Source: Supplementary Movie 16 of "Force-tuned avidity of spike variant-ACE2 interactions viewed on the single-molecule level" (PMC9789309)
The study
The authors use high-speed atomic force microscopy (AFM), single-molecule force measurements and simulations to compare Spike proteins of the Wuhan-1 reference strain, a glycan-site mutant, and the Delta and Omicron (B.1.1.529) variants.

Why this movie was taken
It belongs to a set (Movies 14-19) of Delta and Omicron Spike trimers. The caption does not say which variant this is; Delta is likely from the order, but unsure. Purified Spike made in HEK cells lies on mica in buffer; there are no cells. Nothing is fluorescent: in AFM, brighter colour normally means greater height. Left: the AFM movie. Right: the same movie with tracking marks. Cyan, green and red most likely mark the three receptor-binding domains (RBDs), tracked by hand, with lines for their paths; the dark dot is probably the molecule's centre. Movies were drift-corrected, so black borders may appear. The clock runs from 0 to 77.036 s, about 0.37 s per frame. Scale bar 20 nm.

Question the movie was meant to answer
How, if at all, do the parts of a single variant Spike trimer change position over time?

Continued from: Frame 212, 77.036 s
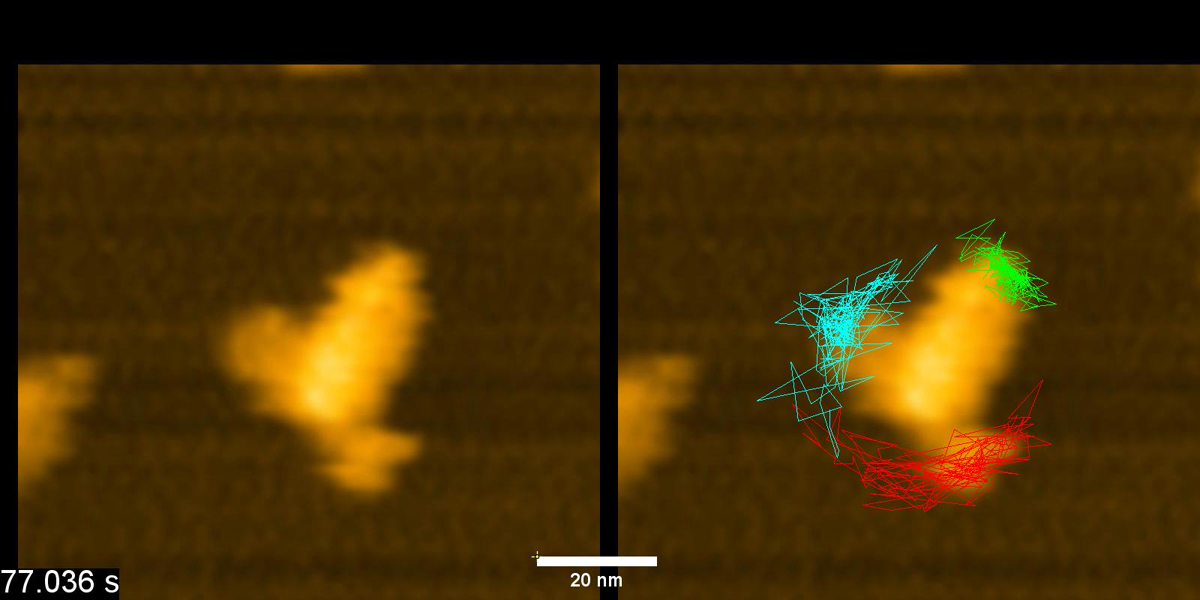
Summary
A single Spike trimer, probably Delta, lies on mica without membrane or receptor. Its anchored core carries S1 arms that probably pivot on flexible connections, driven by thermal motion, limited by their tethers and held briefly by weak surface contacts. It starts splayed into three lobes (0 s). The cyan-tracked arm swings first, up beside the green-marked ridge (5-9.1 s), and returns about 30 nm by 9.5 s, in the same frame interval as the red-tracked arm's first jump. The red-tracked arm then sweeps about 30 nm around the core (12.8-13.9 s) and keeps swinging along a broad arc. At 29.573 s the core turns and shifts a few nanometres and one lobe looks detached, but by 29.938 s the molecule is whole, so this was a brief slip or scan disturbance. Open, compact and rod-like poses then alternate: widely open at 33.2 s, compact and about 30° more upright at 40.5 s, V-shaped at 45.6 s. At 77 s the molecule is three-armed again, with no lasting loss of an arm.

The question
The parts do change position, repeatedly, reversibly and unequally. By 77.036 s the cyan and red tracks each reach about 40 nm between their farthest points, although most of the cyan track lies within about 18 x 23 nm. The green track stays mostly within about 11 nm and the centre within about 10 nm. Part of that smaller wander is added by frame-to-frame alignment, which can shift the whole image by up to 10 nm. The pose changes at 0, 40.5, 45.6 and 77.0 s show the motion without the tracks. The movie answers the question partly. It shows that lobes move, but not that each is an RBD or is "up" or "down". Hand tracking, a tracked panel that repeats an older image about every fifth frame, motion faster than a frame, mica and tip pushing limit rates and distances. One molecule cannot establish a variant difference: its arm tips average 18-21 nm from the centre, and a later AFM study found almost the same mean, about 18 nm, for Delta and Omicron BA.1 (PMC13528683).

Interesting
1. The green-marked ridge stays tall and joined to the core, often as one rod (39.1 and 77.0 s), and at 29.6 and 44.9 s the core swings while the ridge stays nearly still. It seems the best-held part, but may include S2 or be an S1 arm fixed by mica. Another trimer of this set (Movie 15) also has one sweeping arm and two quiet ones, so unequal mobility is not peculiar to this molecule; its cause is uncertain. RBD-specific and S2-specific antibody fragments, imaged by AFM, could identify each lobe.

2. The mobile arms reach farther than an RBD hinge should allow, sometimes on thin necks (33.2 and 43.1 s). In RBD-up cryo-EM structures the RBD lies only about 5 nm from the centre, and the later study suggests that contact with a surface lets it extend farther; a mutant favouring the closed state stayed closed on mica, so adsorption alone probably does not open the trimer (PMC13528683). Ultracentrifugation also points to open Spike trimers in solution that RBD movement alone cannot explain (PMC10573103). Much of S1 may therefore swing out, with partial opening of the trimer. I am moderately confident of flexible necks, less so of what they contain. Disulfide-locked RBDs and trimers with known furin-cleavage state would test this.

3. The cyan-tracked arm keeps returning to one region, where its track is densest. This could be a preferred conformation or a sticky mica patch. The recurrence is clear, the cause open. Changing surface chemistry, salt, scan direction and tip force across many trimers would separate the two and reveal tip-driven motion.

